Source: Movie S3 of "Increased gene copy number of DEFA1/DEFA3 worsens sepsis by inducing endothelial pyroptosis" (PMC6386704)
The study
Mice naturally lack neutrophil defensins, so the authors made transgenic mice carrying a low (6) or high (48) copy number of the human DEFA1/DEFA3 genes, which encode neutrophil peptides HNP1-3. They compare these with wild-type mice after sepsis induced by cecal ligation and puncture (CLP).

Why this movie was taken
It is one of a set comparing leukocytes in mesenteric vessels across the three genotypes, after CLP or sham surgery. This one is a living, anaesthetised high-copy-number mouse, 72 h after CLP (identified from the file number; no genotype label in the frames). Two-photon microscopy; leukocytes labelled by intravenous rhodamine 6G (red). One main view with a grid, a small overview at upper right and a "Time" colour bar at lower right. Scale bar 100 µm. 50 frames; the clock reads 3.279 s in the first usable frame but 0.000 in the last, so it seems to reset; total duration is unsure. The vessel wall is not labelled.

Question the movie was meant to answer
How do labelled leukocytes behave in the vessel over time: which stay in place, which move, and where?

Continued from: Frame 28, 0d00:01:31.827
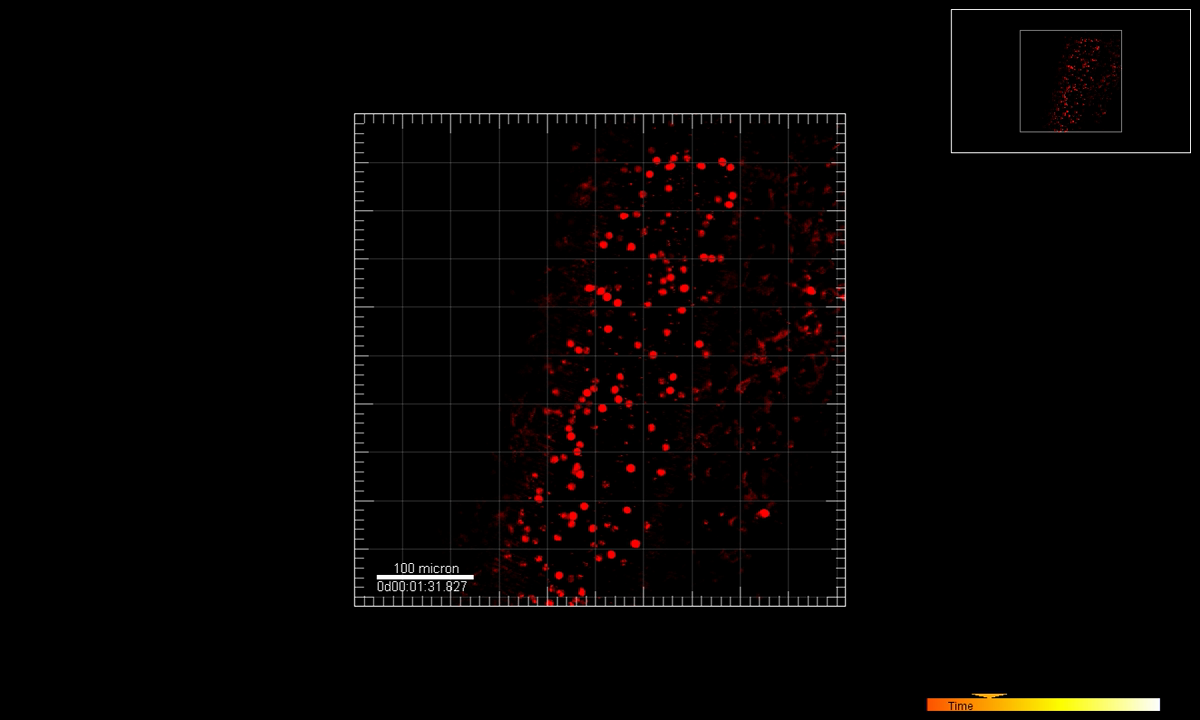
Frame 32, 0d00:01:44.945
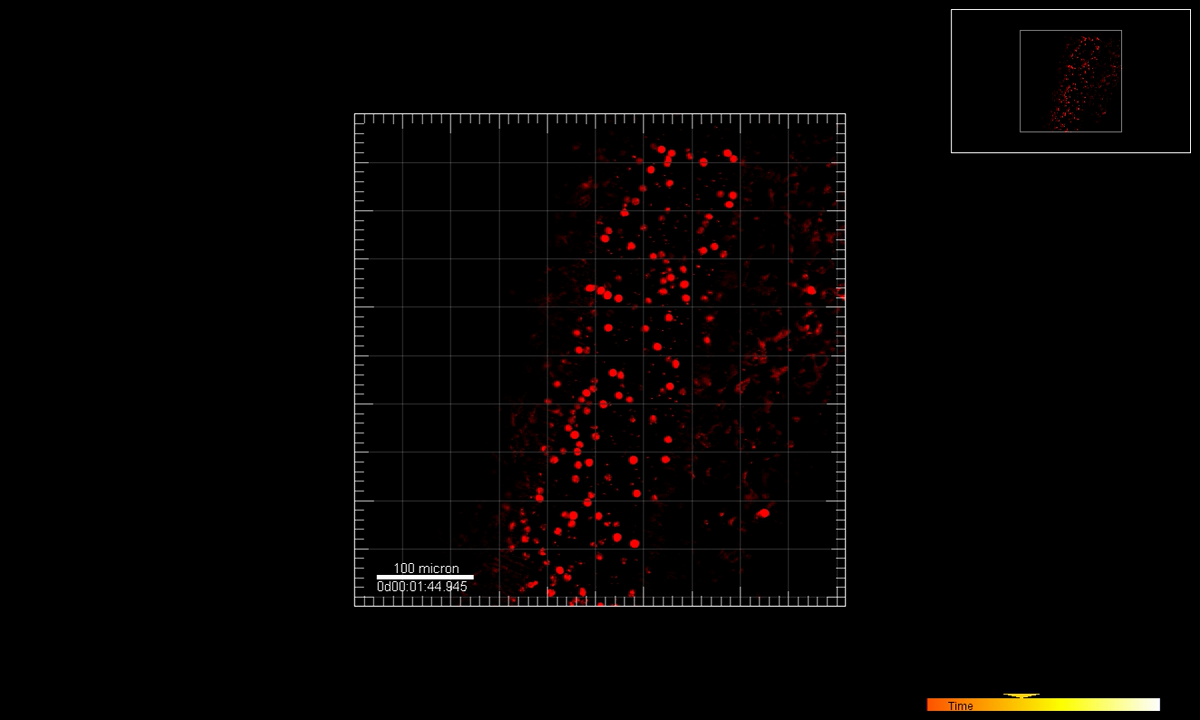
Leukocytes that were touching are now separating, which supports my view that each cell is held mainly by its own bonds to the endothelium. Near the opposite wall, one of a pair rolls on at about 2 µm/s while its partner slows almost to a stop. The row of three there also loosens as the middle cell pulls ahead. On the crowded flank, one cell stays beside a fixed neighbour for 3 s, then creeps off about 10 µm.

Another cell there swings about 10 µm around an overlapping neighbour in one 3 s step, then stays nearly still beside it, probably pivoting under shear before new bonds catch.

A roller near the upstream end slows from about 3 to 0.5 µm/s while still well short of any large adherent cell, so stickier endothelium or its own integrin activation may be slowing it. One large leukocyte nearby and the downstream pair do not shift in 13 s, as expected of firm adhesion. None visibly emigrates.

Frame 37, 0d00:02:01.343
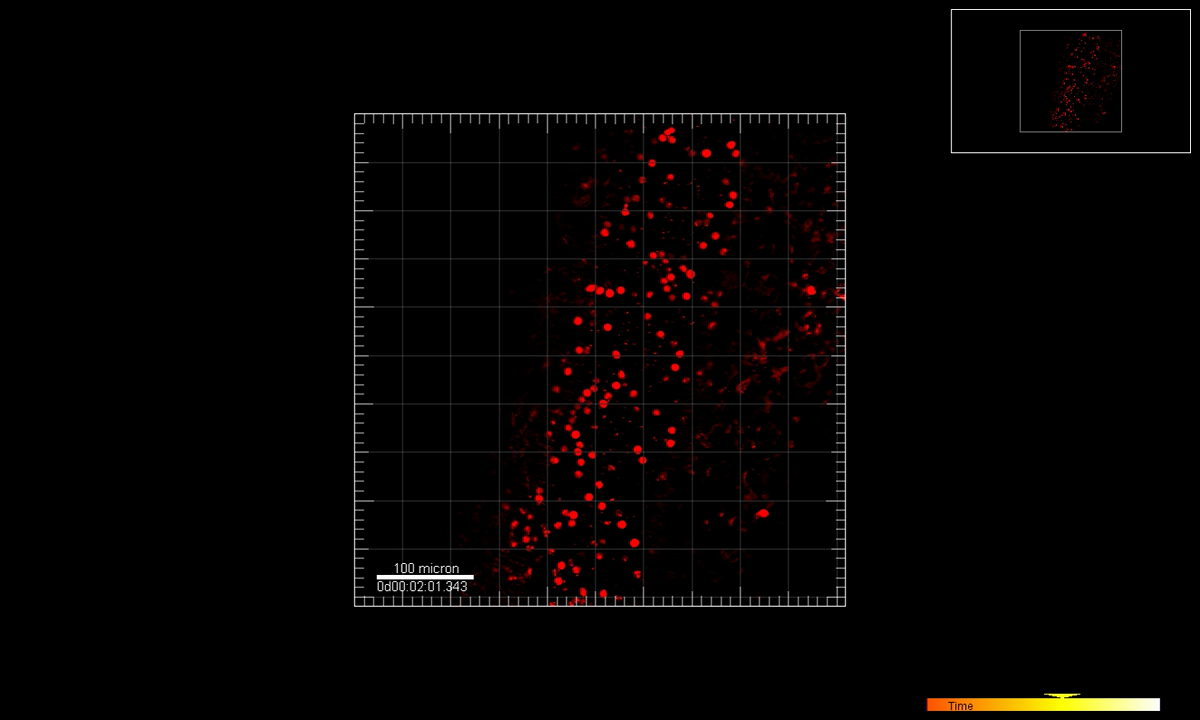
Leukocytes are still being sorted by grip rather than settling into general arrest. The touching pair near the downstream end and the large cell near the upstream end have both held for about 75 s, since 46 s, so both look firmly adherent, probably through integrins. The large cell is the one that rolled in and stopped, which makes it the clearest case here of rolling passing into arrest. The cells just beyond the downstream pair are not arrested: a cluster of three creeps 9–20 µm downstream, mostly in the later steps.

Toward the opposite wall, a roller slows from about 2 to 0.3 µm/s as it closes on a slower cell, and the two then creep on almost together. Crowding could slow it, or both may be on the same sticky endothelium. Another roller does the reverse, speeding up from about 0.3 to 2 µm/s as it nears a slower cell, probably as bonds fail, so nearness still does not predict stopping.

In mid-vessel, a cell swings around a fixed neighbour, then nearly stops beside it. On the crowded flank, many cells barely move, though a few creep 8–12 µm. None visibly emigrates.

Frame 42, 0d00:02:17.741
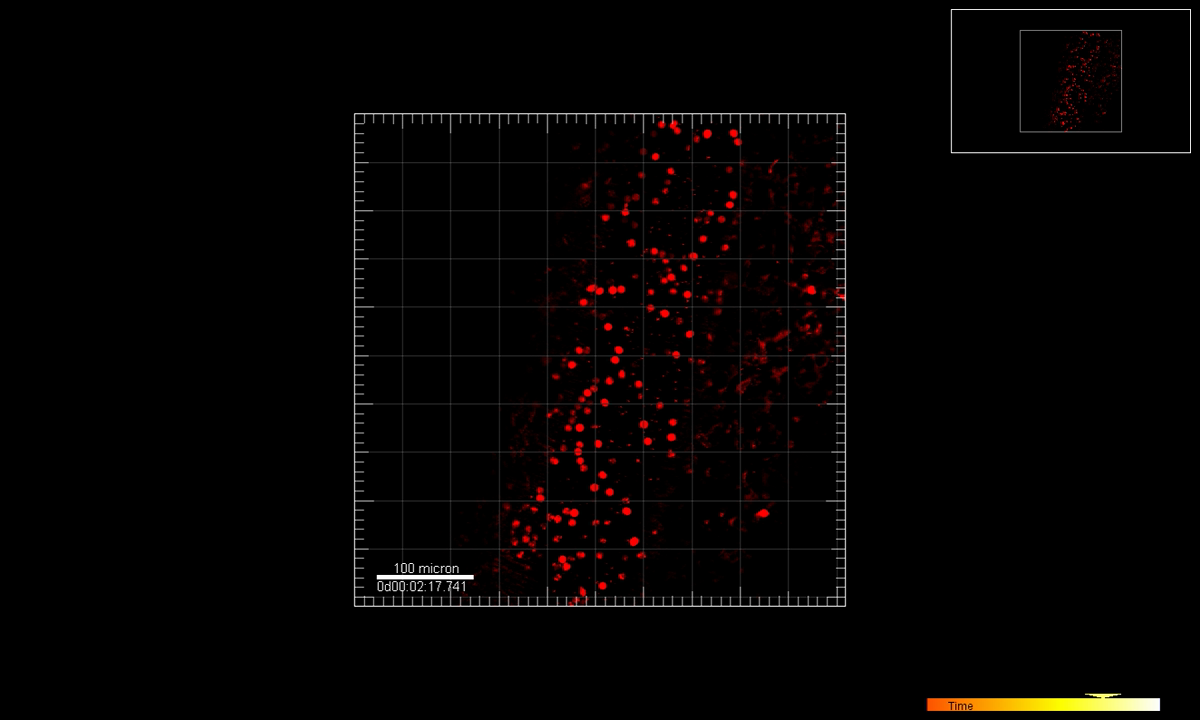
Leukocytes keep the same mixture of firm adhesion and slow rolling, with no drift toward general arrest. The touching pair near the downstream end and the large cell near the upstream end have now both held for about 90 s, strengthening the case for integrin-mediated adhesion.

Rollers still change grip individually. Just beyond the downstream pair, a large leukocyte accelerates from about 0.6 to over 2 µm/s, as expected if its bonds fail faster than new ones form. In mid-vessel, two neighbouring pairs draw apart as their leading cells roll faster. By contrast, a roller near the crowded flank slows from about 2 to below 0.5 µm/s as it comes against a nearly stationary leukocyte; crowding or a shared sticky patch of endothelium could explain this.

A third brief body beyond the opposite wall, followed later by a short streak, adds support for flow in a small neighbouring vessel. None visibly emigrates.

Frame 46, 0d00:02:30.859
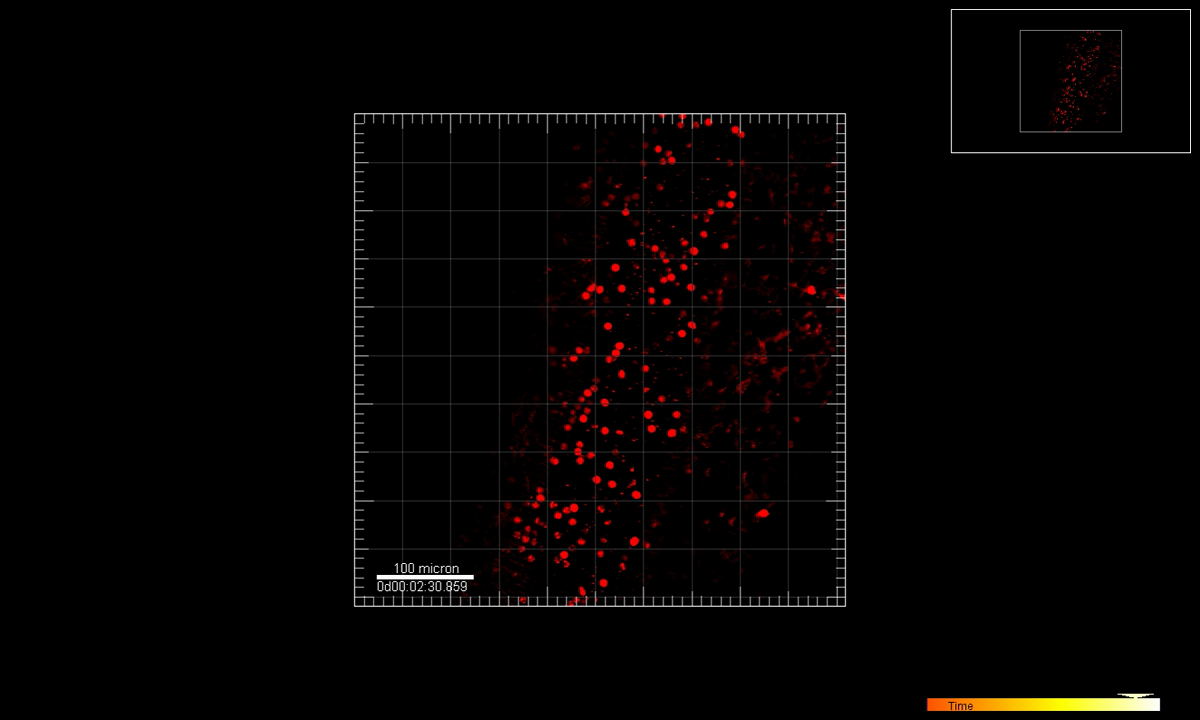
Two leukocytes show that grip is lost locally and abruptly. On the crowded-flank side, one of a held pair leaves its partner, moves about 15 µm around it in one 3 s step, then slows to under 1 µm/s, while the partner stays put. In the same step, a nearly stationary mid-vessel cell slips about 17 µm, then slows again as it closes on a slower neighbour. Other rollers nearby do not surge, so a general rise in shear is unlikely. More probably each cell's last load-bearing bonds failed, and new bonds or crowding then slowed it.

Elsewhere, a roller near the upstream end keeps a steady 1.5 µm/s, and a loose group of four in mid-vessel creeps 5–14 µm. The pair near the downstream end and the large upstream cell have now both held for about 105 s, strengthening the case for firm adhesion. Another brief streak beyond the opposite wall again suggests flow in a small vessel there. None visibly emigrates.

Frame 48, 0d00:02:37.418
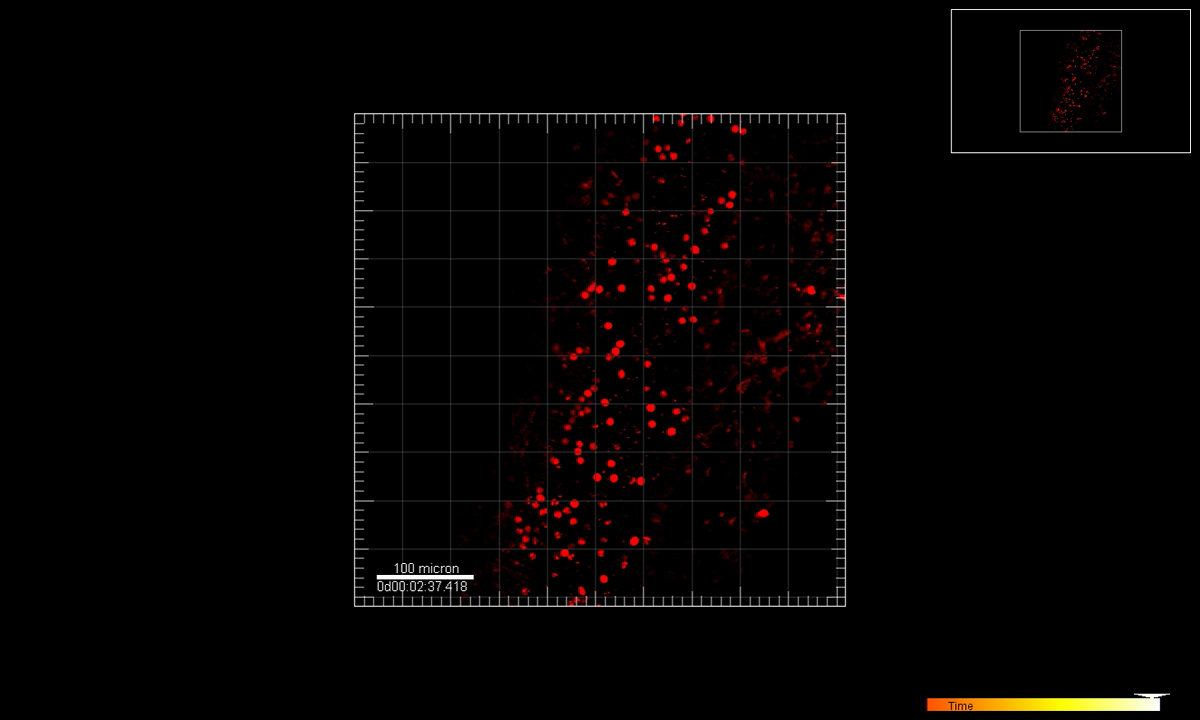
The leukocytes keep rolling and holding side by side, and each one's speed still seems to depend on its own bonds to the endothelium. Toward the opposite wall, a roller speeds up from about 1 to 3 µm/s and draws level with a slower cell. A mid-vessel leukocyte likewise goes from about 1 to over 2 µm/s. Both surges come in the second 3 s step, so a brief rise in shear could have helped. However, a faster roller farther upstream slows from nearly 3 to 2 µm/s in that same step, so differences in bond turnover or endothelial stickiness remain the better explanation.

The loose mid-vessel group of four is stretching out: one cell advances 8–9 µm while another manages about 2 µm, so the cells are not bound together as a unit. The downstream pair and the large upstream cell have now both held for about 110 s, consistent with firm integrin adhesion. Most cells on the crowded flank barely shift, and none visibly emigrates.

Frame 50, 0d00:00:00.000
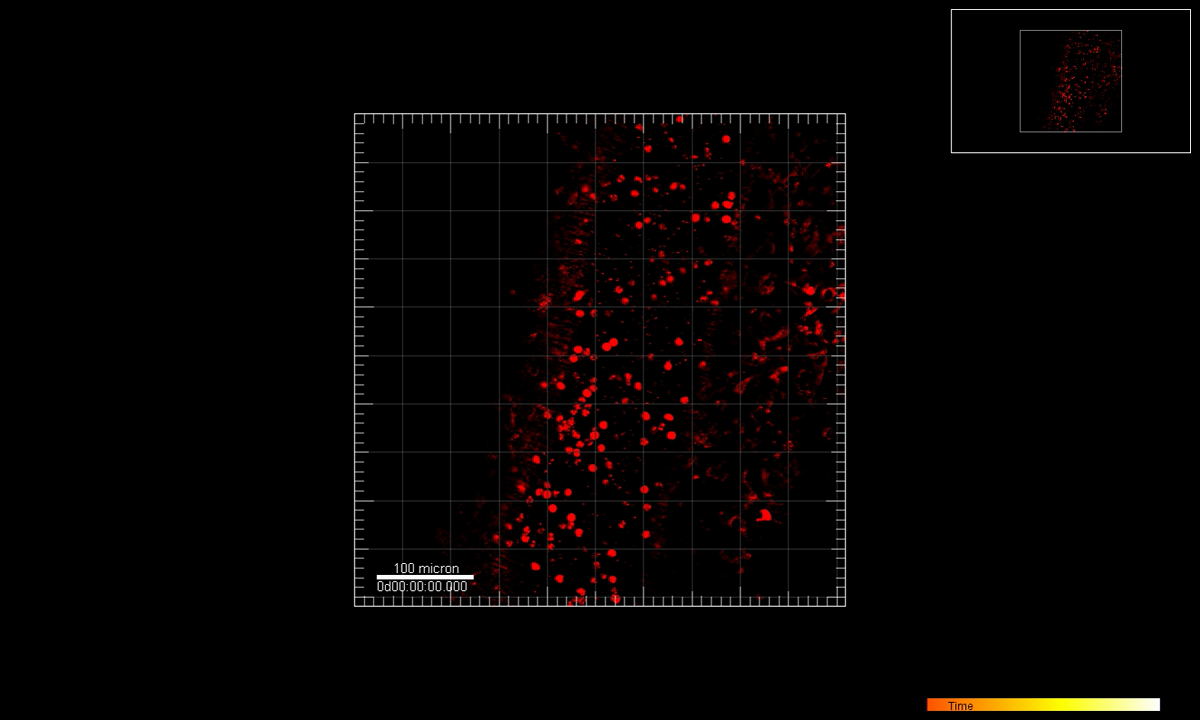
The clock has reset to zero, so this frame most likely returns to the start of the recording, and the wholesale rearrangement is not a sudden detachment. Read as start against end, it shows a leukocyte population that is mostly retained but slides downstream. Large cells are similarly plentiful at both times, about 55–65, while the perivascular cells keep their places. More than half of the leukocytes present at the start can be followed to the end: most of them have crept 60–120 µm, a mean of only 0.4–0.8 µm/s, and some have not moved by a cell width. New cells entering mainly upstream make up the rest, so replacement is partial, and about a third of the cells at the end have held for a minute or more.

The dense early cluster of small bodies and leukocytes along the crowded flank is much sparser at the end, as creeping or release could explain. However, the wall striations and many perivascular cells are also fainter by then, so a shift in focal depth or fading of the dye may contribute and weakens my comparison of the two sides. No emigration could be followed, and linking this traffic to HNP1-3 needs the wild-type, low-copy and sham movies.

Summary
In this septic mouse, the vessel wall catches leukocytes from the blood, holds about a third to two fifths at any time and lets the rest roll very slowly. At 3 s dozens already line the lumen. Rollers mostly advance at 0.3–1.3 µm/s, with bursts of 2–3 µm/s. In mesenteric veins after lipopolysaccharide, rolling is about 7 µm/s (PMC3919751), so grip here is strong, probably through selectins plus partly activated integrins. Speeds change individually: cells slip 15–20 µm in one 3 s step and slow again (16, 52, 108, 144 s). Touching a neighbour does not reliably stop a roller.

A loose group of small bodies moves downstream, catches, moves again and sheds some members (33–66 s). A large leukocyte rolls in at 2–3 µm/s, stops by 46 s and stays to 157 s, as does the touching downstream pair: probably firm integrin adhesion. More than half of the starting cells remain in view at the end, so turnover is partial.

The 0.000 frame is the start: it nearly matches 3.279 s, with rollers a few micrometres farther upstream.

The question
The movie answers this largely. Movers travel along the vessel away from the crowded end, fastest in mid-vessel and toward the opposite wall (13, 75 s). The share held over 13 s is about 30% early and about 40–45% after 56 s, without general arrest. Bodies occupy at least six nearly unchanged sites on the crowded flank (3, 46, 75, 138 s), although other cells creep away.

Single-frame bodies and streaks beyond the opposite wall (16, 39, 72, 125, 138, 144 s) suggest flow in a small side vessel. No emigration was seen, but the wall is unlabelled, wall and tissue signal fades, and sampling every 3 s misses fast cells. This movie cannot separate neutrophils from monocytes. The sham high-copy and low-copy CLP movies show fewer rounded cells, but one vessel per group, differently placed, cannot prove an effect of HNP1-3.

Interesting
1. Long-held bodies concentrate on one flank while neighbours roll past. The endothelium there may display more ICAM-1 or chemokine, or experience lower shear. I am moderately sure of the holding but unsure of the cause, since focal depth differs. Full-depth stacks with ICAM-1 and E-selectin antibodies and flow-tracking beads would test it.

2. Leukocytes slip abruptly and catch again while nearby rollers do not surge. This suggests local bond failure; in flow chambers, breaking one load-bearing tether makes a neutrophil jump forward (PMC4928115). Rollers also slow together modestly at about 69–95 s, so shear may vary too. I am fairly sure of the behaviour, not the molecules. Faster imaging of membrane-labelled neutrophils, with selectin or integrin blockade, would separate these.

3. Small bodies travel together, gather beside leukocytes, then partly disperse (33–66 s). They may be platelets; a review describes HNP-1 acting on platelet integrin αIIbβ3 and building fibrinogen networks (PMC12937979). My confidence is low, because fragments or cells cut by the focal plane could look similar. Anti-GPIbβ and Ly6G labelling, P-selectin blockade and comparison across genotypes would test this.

